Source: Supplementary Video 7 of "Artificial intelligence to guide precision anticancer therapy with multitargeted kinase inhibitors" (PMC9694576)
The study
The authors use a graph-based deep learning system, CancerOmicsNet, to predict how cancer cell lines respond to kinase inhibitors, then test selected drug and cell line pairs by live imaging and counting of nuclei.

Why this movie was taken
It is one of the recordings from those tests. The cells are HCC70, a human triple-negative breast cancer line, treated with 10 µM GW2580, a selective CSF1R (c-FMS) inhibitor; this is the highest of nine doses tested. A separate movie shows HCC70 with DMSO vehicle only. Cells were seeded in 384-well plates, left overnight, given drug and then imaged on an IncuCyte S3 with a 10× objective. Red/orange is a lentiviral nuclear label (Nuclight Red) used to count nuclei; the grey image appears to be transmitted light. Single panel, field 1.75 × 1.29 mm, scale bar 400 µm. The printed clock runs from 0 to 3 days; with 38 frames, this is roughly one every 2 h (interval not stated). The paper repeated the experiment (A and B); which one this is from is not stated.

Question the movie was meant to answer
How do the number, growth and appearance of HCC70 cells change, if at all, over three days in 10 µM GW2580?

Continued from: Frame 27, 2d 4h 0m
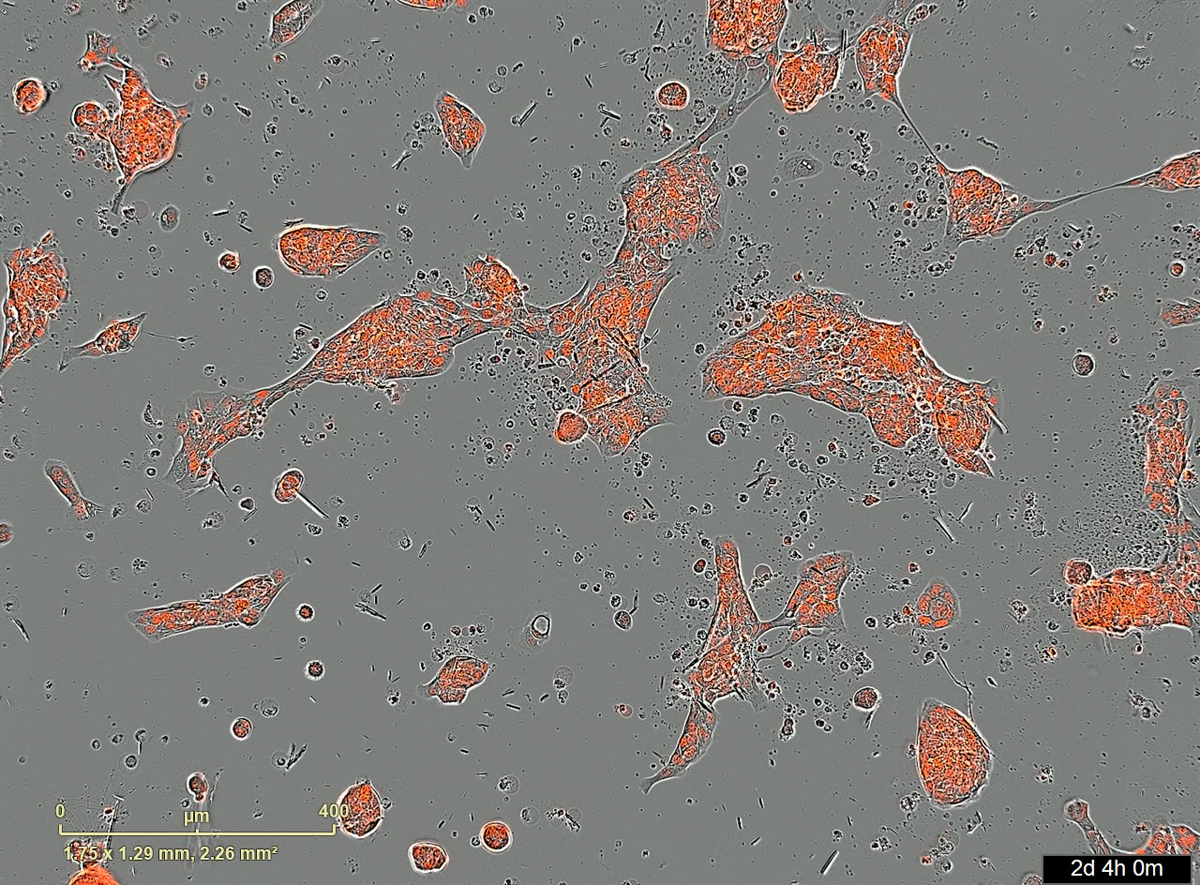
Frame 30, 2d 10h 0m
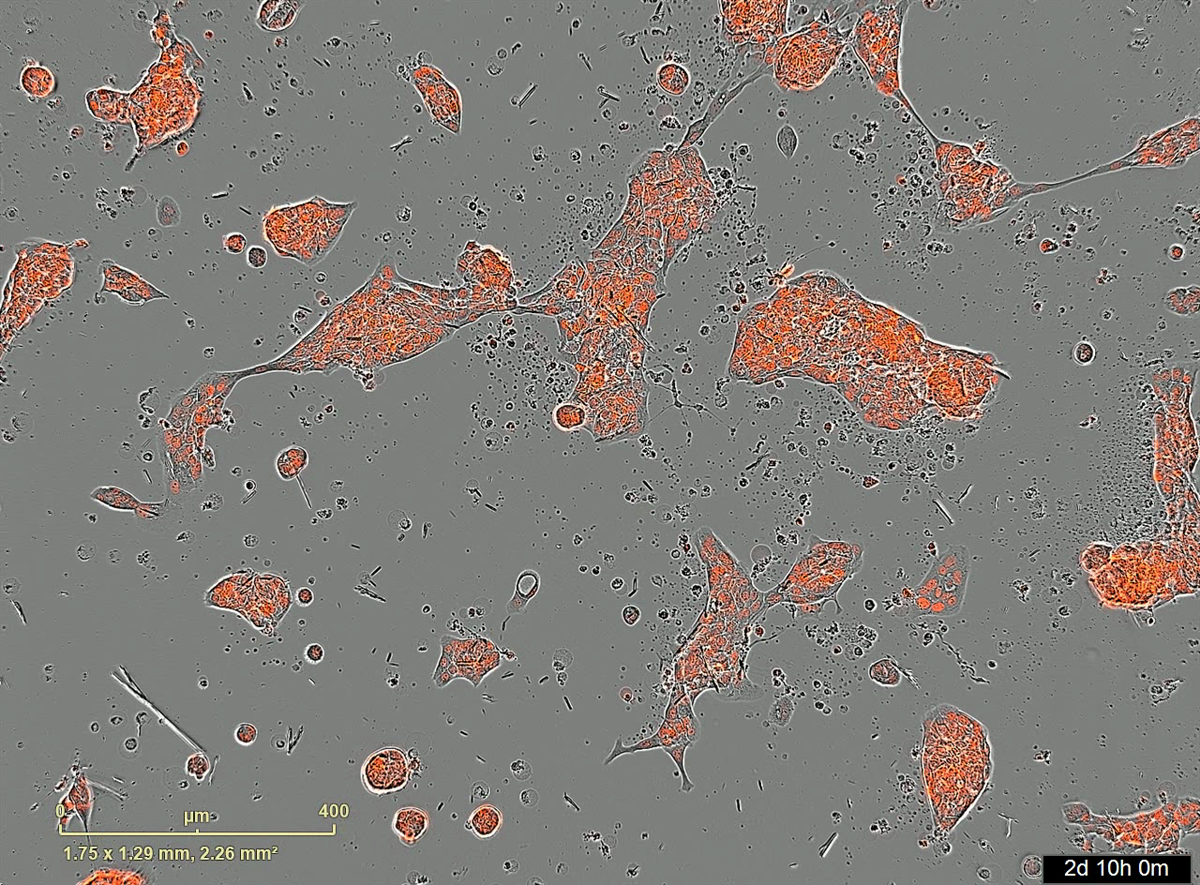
The HCC70 sheet has fused its two arms into one slab and is now contracting as a unit. Its pointed tail withdraws by 2d 6h and becomes a dense, bright-edged lobe, while the opposite tip draws in by 2d 8h. Debris stays trapped along the former gap, so closure is still incomplete there. Shared junctions probably let actomyosin tension pull across the whole group; crowded nuclei in the lobe suggest thickening rather than demonstrated growth.

Smaller groups keep crawling. A spindle-shaped one at the far left reaches the central arc's lower end by 2d 10h. The elongated lower-left island throws out a long tip at 2d 6h, then retracts both ends into a compact body, while the V-shaped group's leg forks. The small detached group spreads further, its nuclei still distinct, consistent with continued viability.

A bright labelled fragment at the sheet's upper edge may be a dying or shed cell, but widespread loss is not evident.

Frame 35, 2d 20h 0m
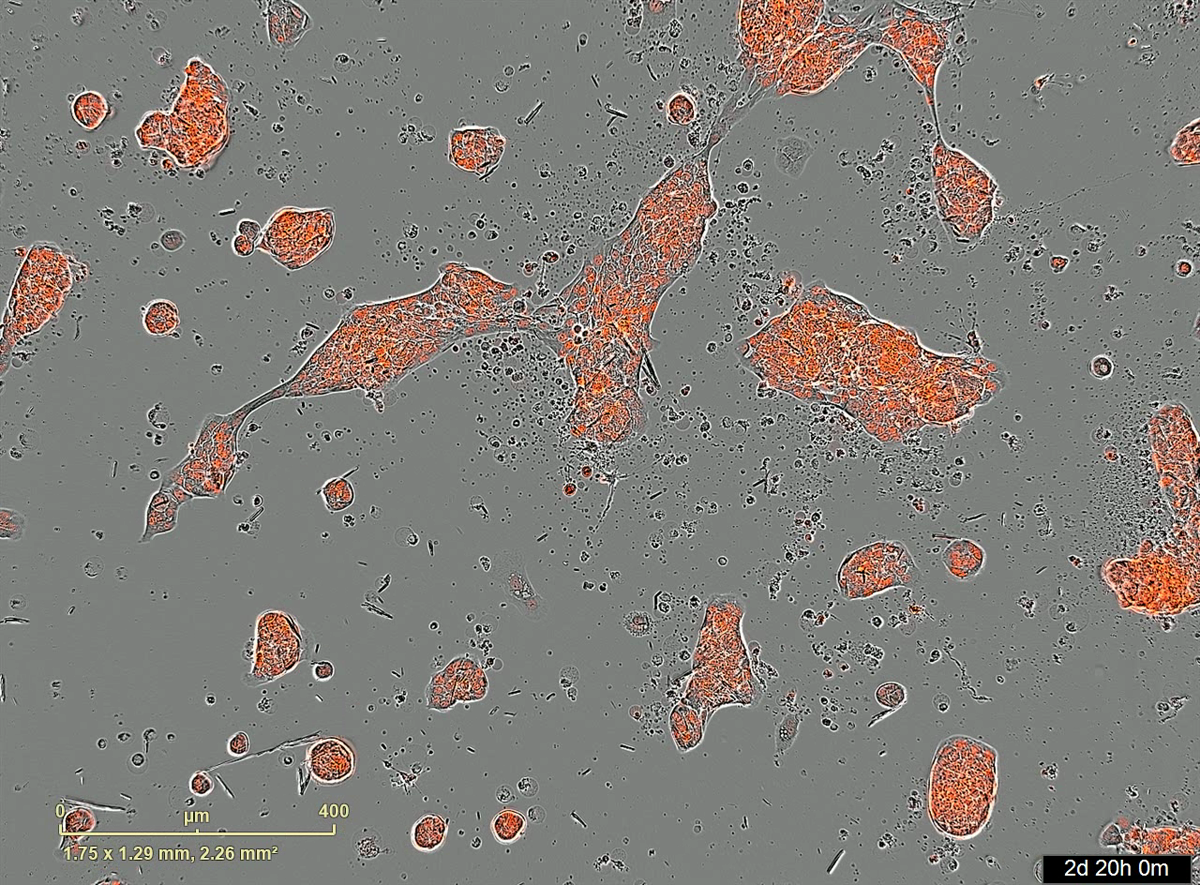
The HCC70 groups now shift toward compaction, with contraction and cell-cell cohesion outweighing adhesion to the plastic in many of them. The V-shaped group retracts its forked leg by about 2d 14h, while its bridge to the neighbouring island stretches to a thread and fails by 2d 16h; the freed island becomes oval. The spindle group at the upper left rounds up by 2d 16h. The small flat detached group also contracts into a ball by then, so its spreading no longer supports viability, though it keeps its nuclear label.

Some cells die outright. A well-spread, labelled cell tethered to the freed island at 2d 14h has collapsed by 2d 16h into granules around a small bright labelled remnant. At the central arc's foot, a refractile round cluster is intact at 2d 16h and gone by 2d 18h, replaced by a burst of granular debris and two small labelled bodies. Fragmentation this fast fits apoptosis or lysis, which no marker here separates.

In the upper right, the long thread to the edge island fails between 2d 18h and 20h and both ends recoil. The large central arc holds, and absorbs its side knob. The lower-left spindle separates from it by 2d 12h, then probably rejoins by 2d 18h.

Rounding could reflect late drug stress or simply HCC70 cohesion, since DMSO-treated islands also become domed and rounded; growth remains unproven.

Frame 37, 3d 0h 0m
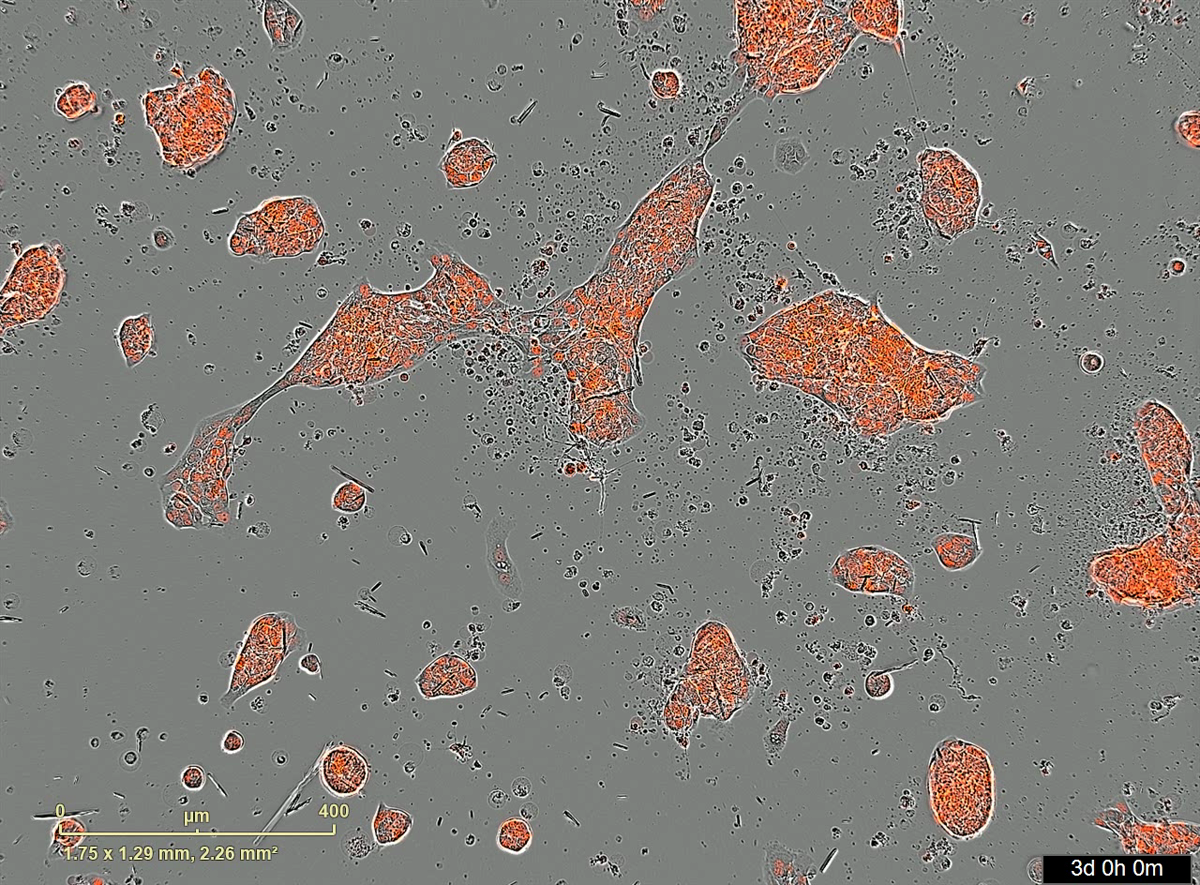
The HCC70 groups end the movie still remodelling, and some rounded clusters flatten again, so the late compaction is at least partly reversible. The ball left of the central arc becomes pointed by 3d 0h, and the small detached group on the right regains an angular edge, restoring some support for its viability. The lower-left island extends a pointed leg, while the arc's lower end draws in its trailing tip and spreads into a broad fan with distinct nuclei, its neck still holding. Adhesion and protrusion therefore remain possible after three days.

Tension and cohesion still compete: in the upper right, the short cellular link thins after 2d 22h to a faint, beaded fibre that still spans the gap at 3d 0h while the two groups draw away from each other. The two round bodies beside the upper-left island are drawn into it, probably through cell-cell junctions, and the former V-shaped group compacts.

At 10 µM GW2580 most of these cells survive and move, with scattered deaths but no mass loss of nuclear label. Islands have consolidated: they cover roughly a fifth to a quarter less area than at their peak near 18 h, whereas DMSO islands keep nearly the same area. The nuclei are too crowded here to say whether proliferation slowed.

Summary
HCC70 cells behave as cohesive epithelial groups in which adhesion to the plastic, cell-cell junctions and contractile tension compete. Domed clusters and single cells flatten, crawl and merge into cords and sheets during the first 10 h, too fast for division to be the main cause. From about 14 h to 1d 20h, islands reshuffle while coverage first plateaus and then slowly declines: broad contacts often persist, thin bridges stretch and snap, and the large right-hand sheet's gap repeatedly narrows and reopens. That sheet loses its outward link by 1d 22h, probably with the death or tearing of stretched leading cells, then its arms close to a debris-marked seam by 2d 4h and form one contracting slab by 2d 10h. Compaction then dominates: by 3d 0h many islands are rounded, smooth-edged and crowded with nuclei, although the central arc still spans open substrate and a few groups respread. Actomyosin tension and cadherin adhesion probably drive this, but neither is labelled. Scattered deaths occur: a spread cell collapses by 2d 16h and a rounded cluster bursts by 2d 18h, without mass loss of nuclear label.

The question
The movie answers this partly. Appearance changes clearly: scattered clusters (0d 0h) become spread networks (1d 2h), then denser, more separate islands (2d 10h and 3d 0h). DMSO-treated HCC70 cells follow much the same course, from scattered clusters to networks to rounded, domed islands joined by thin strands, so this sequence is mainly how the line behaves. There is no rapid, general killing at 10 µM GW2580: nuclear-label area ends about 1.7 times its start, as in DMSO, whereas under PI-103, an effective drug on this line (PMC10452340), it falls to about half its peak. Two differences hint at a modest restraint. After spreading finishes (from 16 h), label area rises only about 5 to 16% here against 17 to 32% in DMSO, and islands lose roughly a fifth to a quarter of their peak area while DMSO islands hold theirs. These are single fields with different starting densities, and crowding hides individual nuclei, so slowed proliferation is possible but unproven. Attributing it to CSF1R needs nuclear counts, replicates and a test for the receptor.

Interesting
1. Spreading gives way to compaction, like a tissue "dewetting" from its substrate. DMSO cells also do it, so GW2580 is not required, but the loss of island area is greater here. Rising contractility, weakening matrix adhesion or late drug stress could add to it; fewer cells could also leave the area smaller. Compare matched densities, vary matrix coating, and inhibit myosin II with blebbistatin or ROCK with Y-27632.

2. Granular debris gathers beside islands, notably below the central arc and next to the far-right island, where a patch is present by about 1d 2h, spreads and lasts to 3d 0h. Similar patches form beside DMSO islands, so the drug need not cause them. Some debris comes from visible cell collapse; the rest could be membrane left by retracting cells. Caspase-3/7 and membrane dyes with single-nucleus tracking would separate these.

3. Rods are abundant from the start but absent from the DMSO field, which supports precipitated drug. Free rods decline mostly within the first day, while others lie on islands that seem to drag them, and some remain free at 3d 0h. Dissolution or gathering by moving cells would make exposure uneven. Use cell-free wells, and measure dissolved drug by LC-MS.

